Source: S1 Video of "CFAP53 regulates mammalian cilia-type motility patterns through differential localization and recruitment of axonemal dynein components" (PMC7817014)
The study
The authors made mice lacking Cfap53 with CRISPR-Cas9 and compared the cilia of different tissues, including single 9+0 cilia on cells of the embryonic node and multiple 9+2 cilia of the trachea and brain ventricles, to learn what CFAP53 does in each type.

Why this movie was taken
It is the control recording for node cilia, from a heterozygous (Cfap53+/-) mouse embryo at embryonic day 8.0; a companion movie shows a Cfap53-/- embryo. The embryo was collected into HEPES-buffered DMEM with 10% fetal bovine serum and filmed at 25°C with a high-speed CMOS camera. Single greyscale panel, apparently transmitted light (the paper does not name the contrast method); no fluorescent marker is described. 100 frames per second for 2 s (200 frames, 10 ms apart); no clock is printed. Scale bar 10 µm, drawn at lower right in the first frame but absent from the last. No structures are labelled in the frames.

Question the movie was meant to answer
Do the node cilia of this embryo move, and if so, how?

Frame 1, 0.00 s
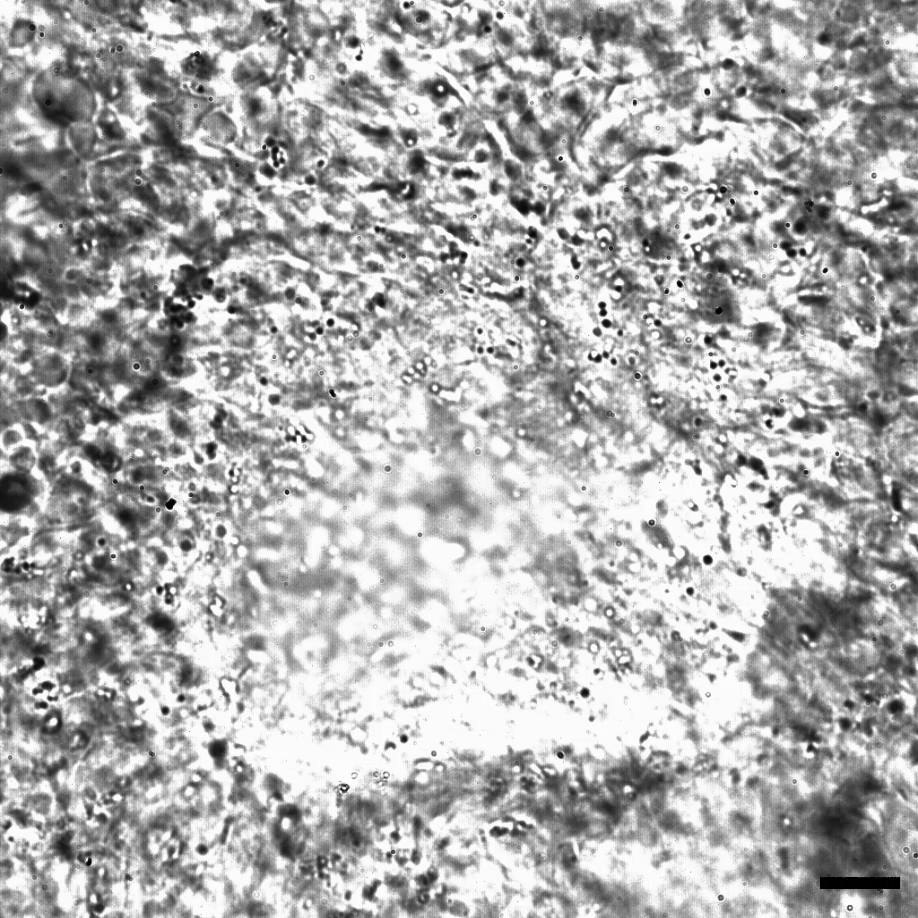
The ventral node of this E8.0 embryo is the mouse's left-right organiser, a shallow pit whose cells each carry a single cilium a few micrometres long. From other work, pit-cell cilia have a 9+0 axoneme without a central pair, and dynein arms drive them in a clockwise rotation. Because they tilt toward the posterior, they sweep fluid leftward. Mostly immotile cilia on the surrounding crown cells sense that flow, and Dand5 mRNA then falls on the left, freeing Nodal signalling there. This embryo keeps one intact Cfap53 copy, so it tests whether its node cilia rotate and sets the baseline for the null. At 100 frames per second, a cilium turning at the usual 10 Hz or so would be sampled about ten times per turn, though 25°C should slow it.

The tissue looks intact, with closely packed cells full of dense granules and refractile droplets, probably lipid or yolk-like vesicles. They surround a paler, smoother area roughly 60 µm across, which is probably the node pit, its floor partly out of focus. Without a label, I cannot confidently tell a cilium from a cell edge or granule here, and one frame cannot show beating. Rotation would appear as short processes changing orientation on fixed bases while the granules stay put.

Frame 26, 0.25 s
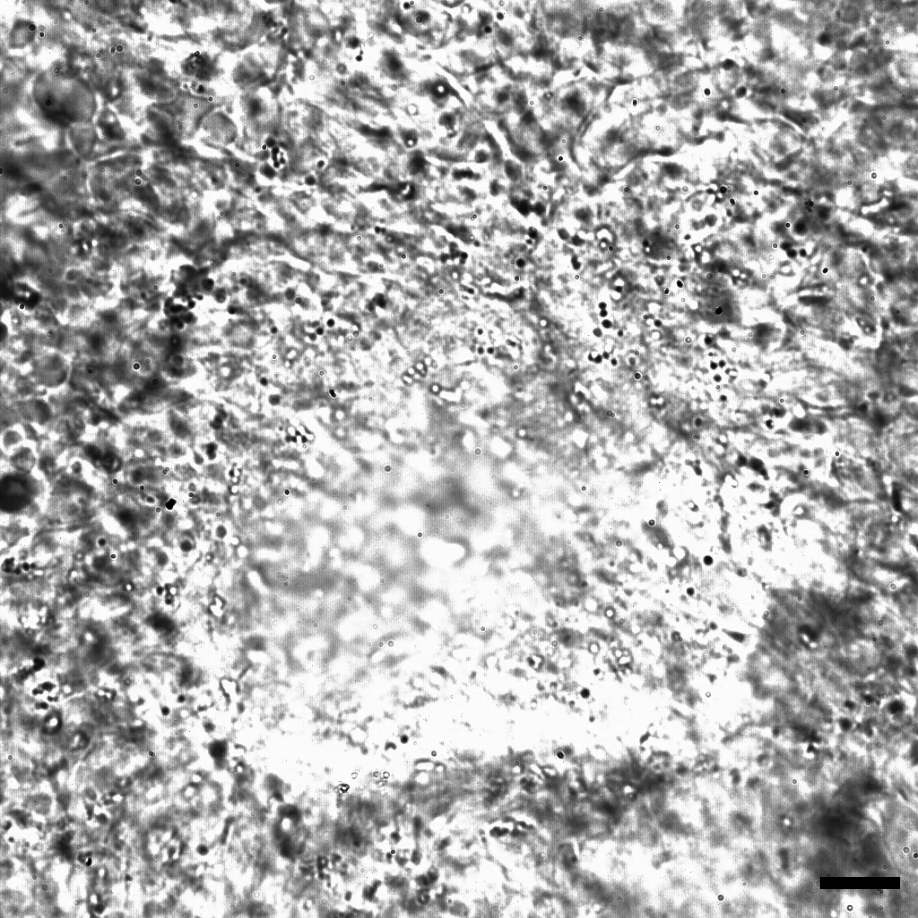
The node's cilia are already turning: within the pale pit, thin shafts and bright or dark tips circle on fixed bases while the cells around them hold still. One cilium near the pit's edge turns every 100 ms or so, close to two and a half turns in this quarter second, and another carries a dark tip round a circle about 6 µm across in roughly 150 ms. Both go clockwise as the embryo is displayed. The granules outside the pit show no such cycling and move together by less than a tenth of a micrometre, so neither tissue movement nor focus change can explain it.

Each shaft is visible mainly by its change from moment to moment, because it is only a fraction of a micrometre thick and lies against mottled, mostly defocused cytoplasm. In other work, dynein drives this turning without a central pair. One cilium at the pit's border behaves differently: its shaft, about 3 µm long, swings irregularly and pauses end-on. No particle crosses the pit, so leftward flow itself is not tested.

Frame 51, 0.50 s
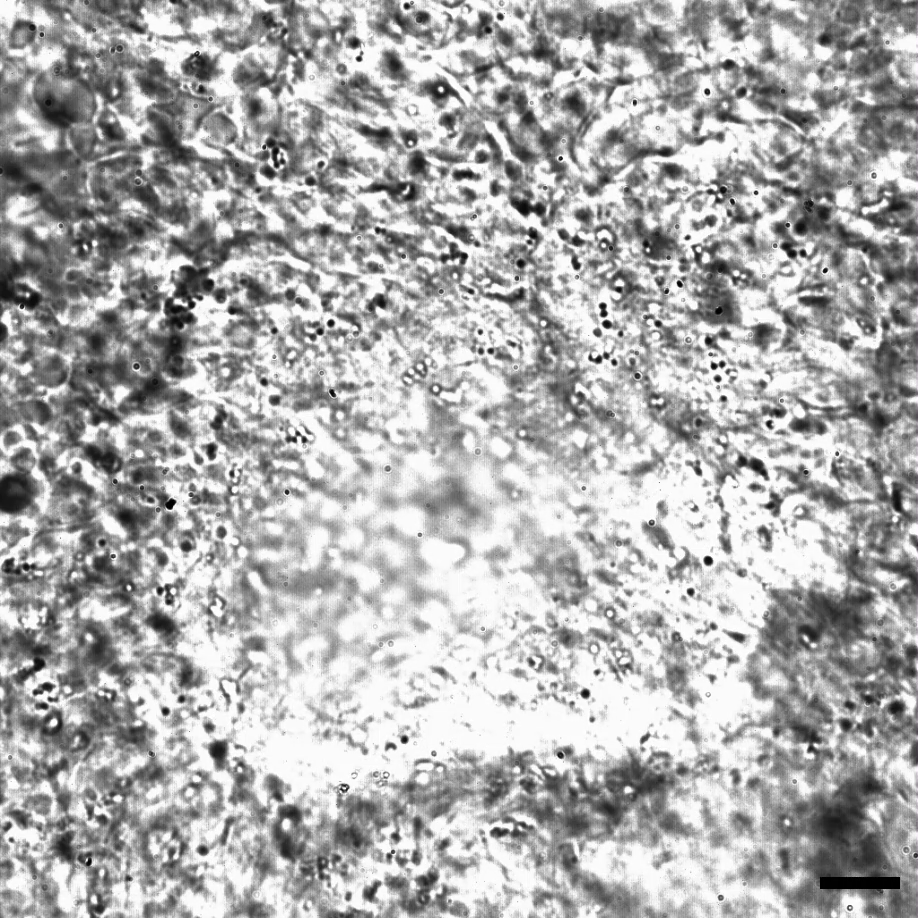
The node cilia keep rotating through this quarter second, and each runs at its own rate. One cilium near the pit's edge still turns about every 0.1 s, a neighbouring tip takes about 0.15 s to go round its circle, and the fastest cilium I can time needs only about 80 ms. The bases stay put, so the shifting edges in the soft mottling come from shafts and tips passing over the cells, some of them out of focus. Rates that differ between neighbours suggest that each axoneme's dyneins set their own rhythm, with little locking of one cilium to the next.

Brownian jitter or noise would not return at a steady interval or travel round a centre in one sense. The cilium at the pit's border is less regular: its shaft points one way, shortens end-on, and points almost the same way again before swinging further. Outside the pit nothing cycles. No particle crosses the pit to report flow.

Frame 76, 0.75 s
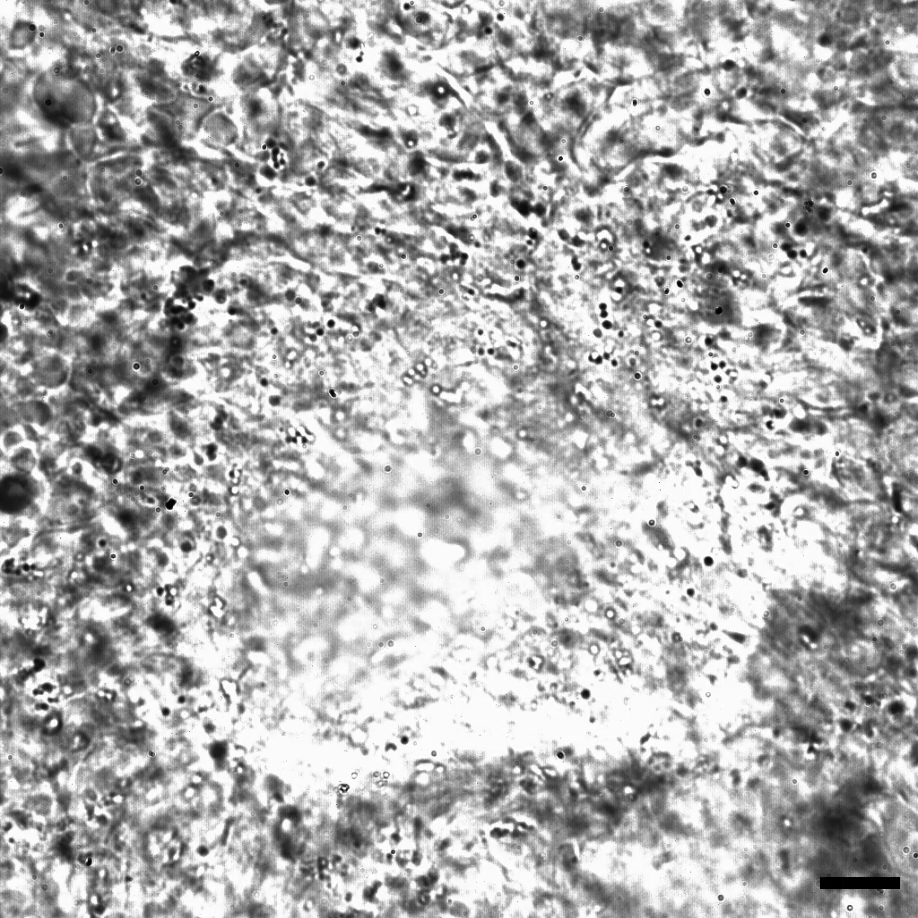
The irregular cilium at the pit's border has now settled into steady rotation, so its dyneins are driving full turns rather than partial swings. Its shaft, roughly 3 µm long, sweeps round its base, lengthens on one side and shrinks to an end-on dot on the other, as a cone tilted away from the line of sight would. It turns in about 120 ms, or 8 to 9 Hz, and the visible shaft curves, with its tip lagging behind the direction of turn.

This cilium goes counterclockwise as displayed, while most cilia I can follow in the pit go clockwise. The odd direction could reflect its placement on the sloping border or a real difference in its beat; the movie cannot tell. The soft patches elsewhere in the pit keep their places as cilia pass over them, consistent with motors bending cilia on stationary cells. Particle flow remains unseen.

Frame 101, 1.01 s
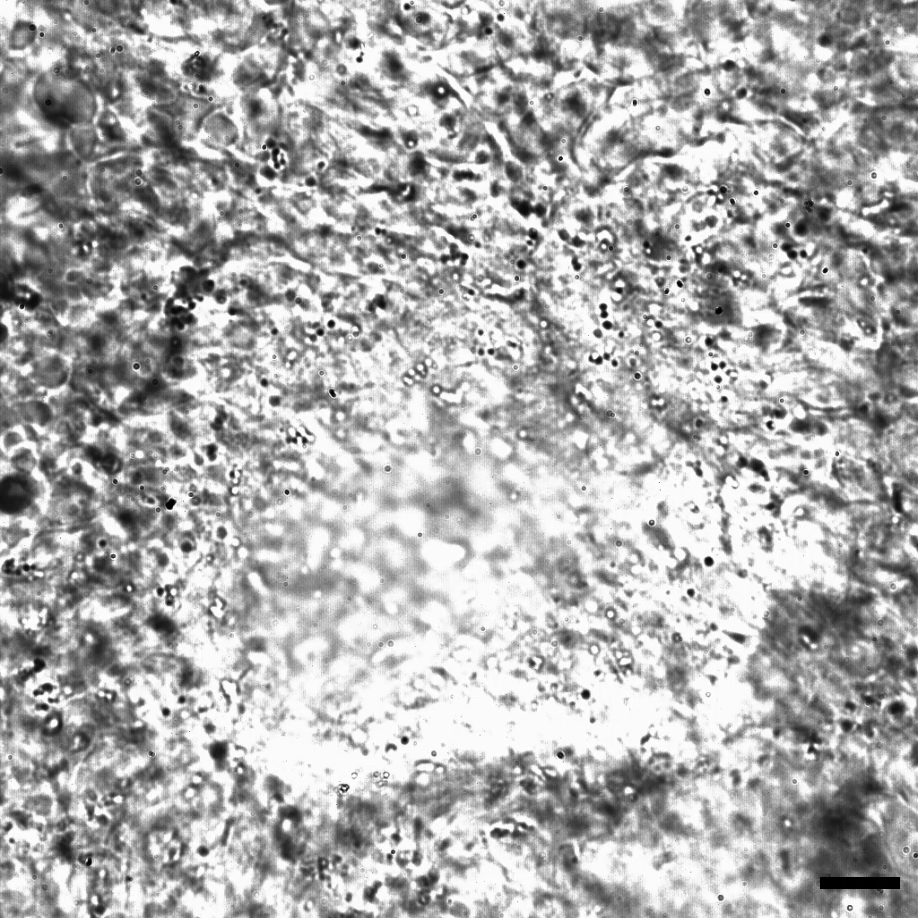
The pit cilia go on rotating with no sign of slowing, and the cell sheet beneath them stays anchored. One cilium at the pit's margin is among the quickest: its shaft swings past the same angle about every 70 to 80 ms, or 12 to 13 Hz, while the border cilium keeps its slower counterclockwise turn of about 120 ms. This spread means each cilium moves through many phases of its cycle relative to its neighbours within a second.

After a full second the tissue has crept by only about 0.2 µm as a whole, far slower and smoother than the beating, so this is probably embryo or stage drift. The few tiny dots over the pit do not share even that drift, so they are probably specks in the optics and cannot trace the fluid. In other work, only two or three rotating cilia move fluid near them at 1 to 1.7 µm per second (PMC6124027), but without a free tracer this movie does not measure flow.

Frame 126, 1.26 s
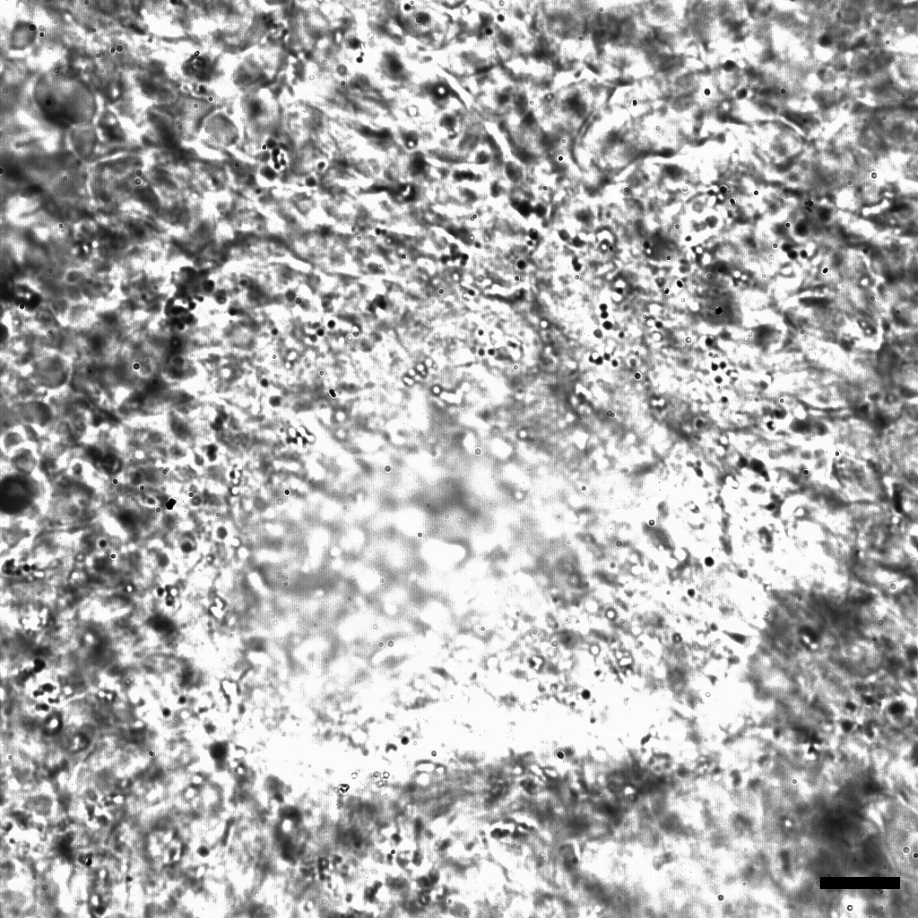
A cilium next to the grey patch at the pit's edge now shows its whole cycle clearly. Its dark shaft points one way, swings clockwise as displayed, shortens to an end-on dot and reappears at its starting angle about 100 ms later, giving close to two and a half turns in this interval. A longer shaft crosses the patch itself and reappears about as often. The patch and its granules stay put, so the movement belongs to cilia above the cells rather than to the cells.

Because each turn brings a cilium back to its starting angle, two moments a quarter second apart can look nearly alike even though dynein is working throughout. The cilia's steady rate across the first five quarter-seconds argues that the axonemes have a constant energy supply and are not fading under the recording conditions. The tiny dots over the pit remain fixed, so flow is still unmeasured.

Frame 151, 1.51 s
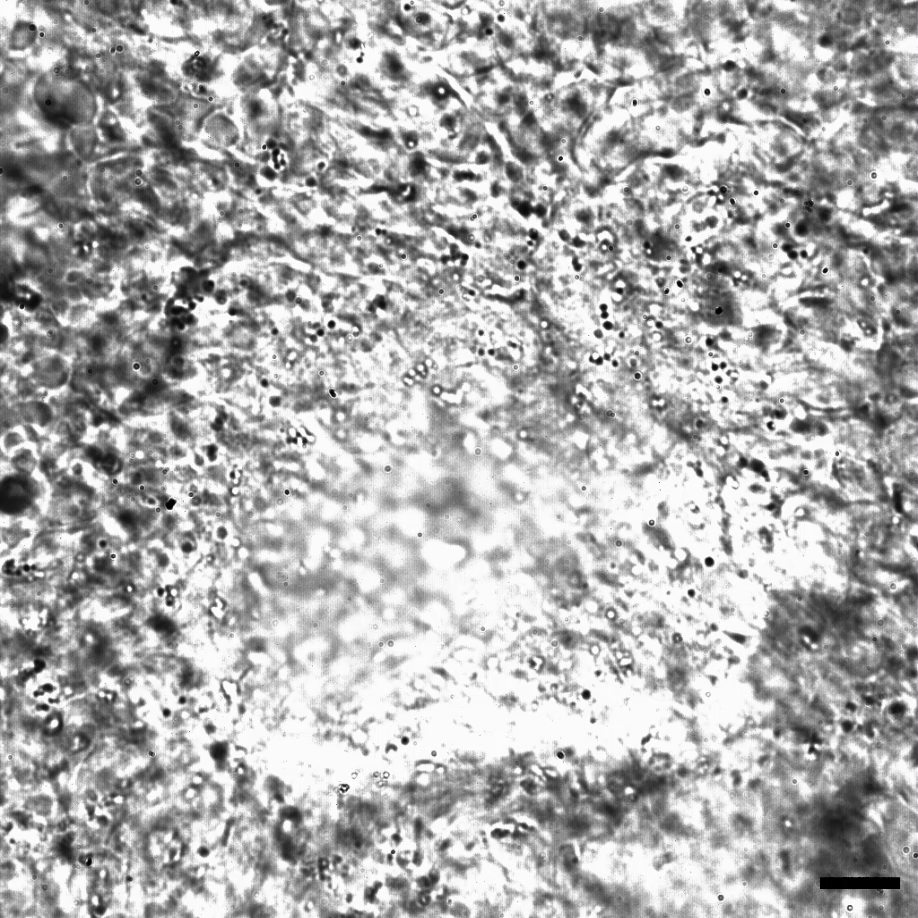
Rotation continues across the pit, including in its defocused part. One cilium on the pit floor points up, sweeps round clockwise as displayed, passes the opposite side and returns to its first position about 0.1 s later. Close to the central smudge, a softer blur brightens and fades about every 110 ms, which is probably a cilium rotating above or below focus. These repeats, and not noise or compression, account for the outlines of soft patches changing over tens of milliseconds and recovering.

Jittering vesicles would wander without a regular period, and material drifting in the pit would not come back. The basal bodies must be held firmly, because each shaft keeps circling the same point through turn after turn. Cells around the pit still show no cycling. Direction can now be read for many cilia, but leftward flow cannot, since nothing free in the fluid can be followed.

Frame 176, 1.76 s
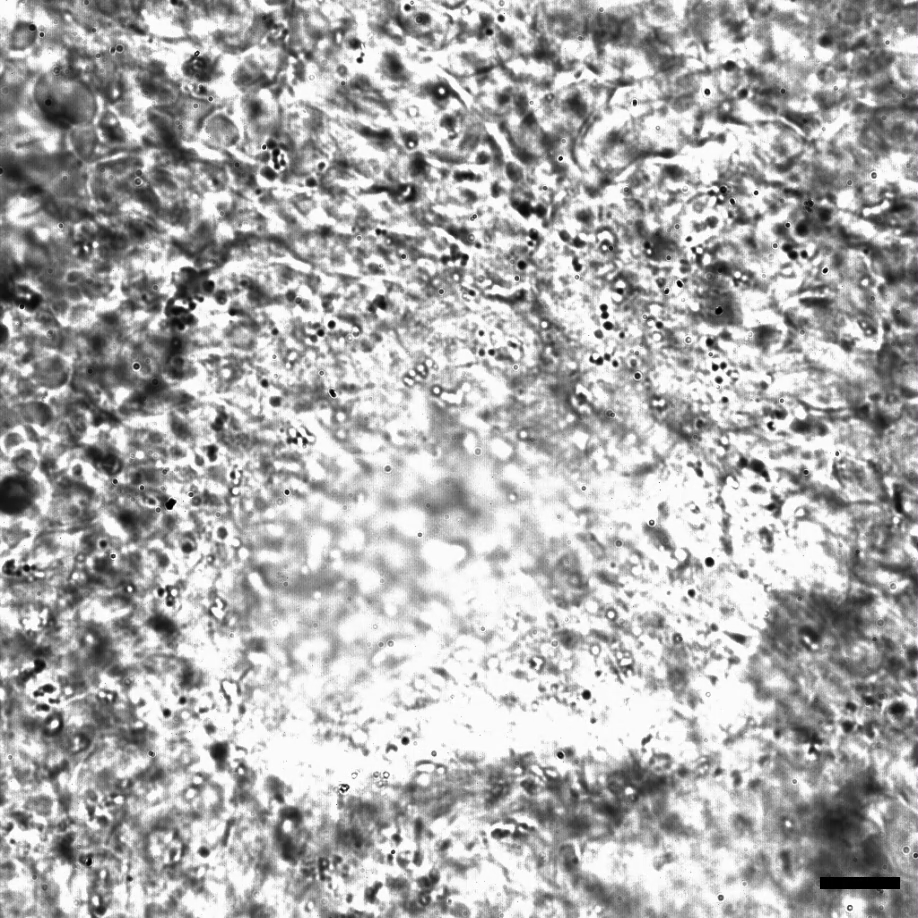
The grey patch at the pit's edge changes because cilia rotate over it. A thin dark shaft, about 3 µm long, sweeps across the patch and comes back about 100 ms later, while the patch itself and the granules a few micrometres away stay in place. Its fainter and darker moments therefore follow the position of the shaft, apart from a general change in sharpness at 1.5 s that comes from image compression and not from the cells.

It is not a lone active spot. A neighbouring tip takes about 150 ms to circle, and the border cilium completes its counterclockwise turn in about 120 ms. Their differing periods leave neighbours out of step, so each stretch of fluid is pushed by cilia at different phases, which would probably smooth the flow in time. The patch marks where one of many rotating cilia is easiest to see. The fixed dots still report no flow.

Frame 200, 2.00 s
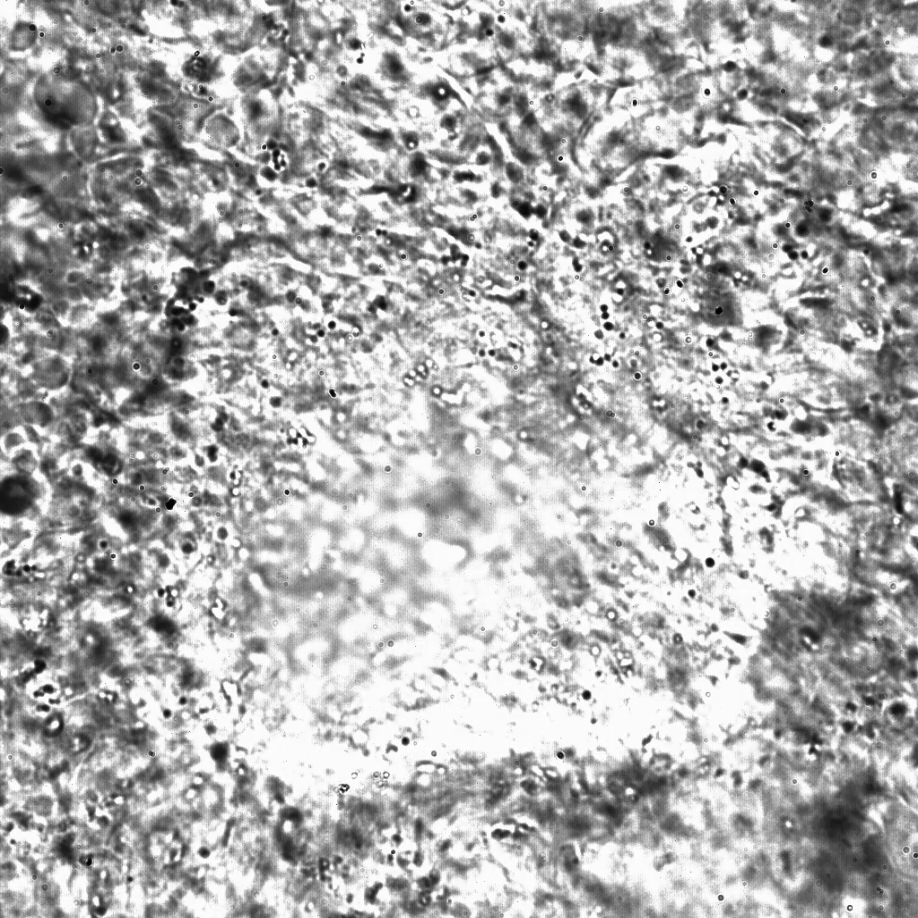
The node ends the two seconds with its cilia still rotating and its cells anchored and intact. The cilium beside the grey patch continues its clockwise turns, about ten per second, and the border cilium still goes the other way at 8 to 9 per second. Across the pit, cilia turn at about 6 to 13 Hz, so each has made roughly 12 to 26 turns in this movie. Nearly all those with a clear circular path go clockwise as displayed.

This matches the clockwise rotation described for node cilia seen from the ventral side, if this view is ventral and not mirrored, which the frames do not state. For the movie's question, one intact Cfap53 copy is enough for 9+0 node cilia to rotate briskly, even at 25°C. The rotation says that dynein works in these axonemes; whether it yields leftward flow is not shown, because the body axis is unmarked and no free particle crosses the pit.

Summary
In other work, each node pit cell turns one posteriorly tilted 9+0 cilium with dynein, driving fluid leftward. Crown cells sense the flow, and Dand5 mRNA then falls on the left (PMC8249388). From 0.00 to 2.00 s, cilia in this heterozygous embryo rotated throughout: thin shafts and tips circled fixed bases across a pit roughly 60 µm wide, while the droplet-rich cells around it showed no cycling. Rates differed between cilia, from about 6 to 13 Hz, and overall activity stayed level for the full two seconds. One cilium at the pit's border swung irregularly until about 0.4 s and then turned steadily, counterclockwise as displayed, at 8 to 9 Hz.

The tissue crept by about 0.4 µm in total, while the tiny dots over the pit kept their places. The dots are therefore probably specks in the optics and cannot report flow. The creep is probably embryo or stage drift, far slower than the beating.

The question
Do the node cilia move, and how? Yes: they rotate. Shafts a few micrometres long sweep round a base, often shortening end-on at one side, and return to the same angle about every 80 to 150 ms. Of 26 spots with one clear frequency and a clear circular path, 25 went clockwise as displayed; the irregular border cilium, not counted among them, went the other way. Clockwise agrees with node cilia seen ventrally (PMC3866868), although the side of view and body axis are not marked here. The companion Cfap53-null movie, examined in the same way, gave no such rotating spots, only loose granules jittering and drifting. One Cfap53 copy is therefore enough for rotation in this embryo, and the contrast suggests that node cilia need the protein to move. Leftward flow and posterior tilt are not established.

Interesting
1. The border cilium rotates opposite to nearly all others, after an irregular start. It may sit on a sloping edge that changes how its path is seen, or its axoneme may beat abnormally. Its direction is clear, its cause is not. Imaging it in three dimensions with labelled axonemes and basal bodies would separate these.

2. Neighbouring cilia keep different rates, about twofold from slowest to fastest. Each axoneme may set its own dynein rhythm, with hydrodynamic coupling too weak to lock them; cilium length or dynein content could also differ. Confidence in the spread is good. Measuring each cilium's length alongside its rate, and repeating in more viscous medium, would test this.

3. Clusters of refractile droplets fill the surrounding cells but are scarce in the pale pit. The neighbours may be endoderm rich in lipid or endocytic vesicles, unlike pit cells. The contrast is clear, but its meaning is uncertain because the pit is defocused. A focal series with lipid and lysosome dyes plus an endoderm marker would test this.

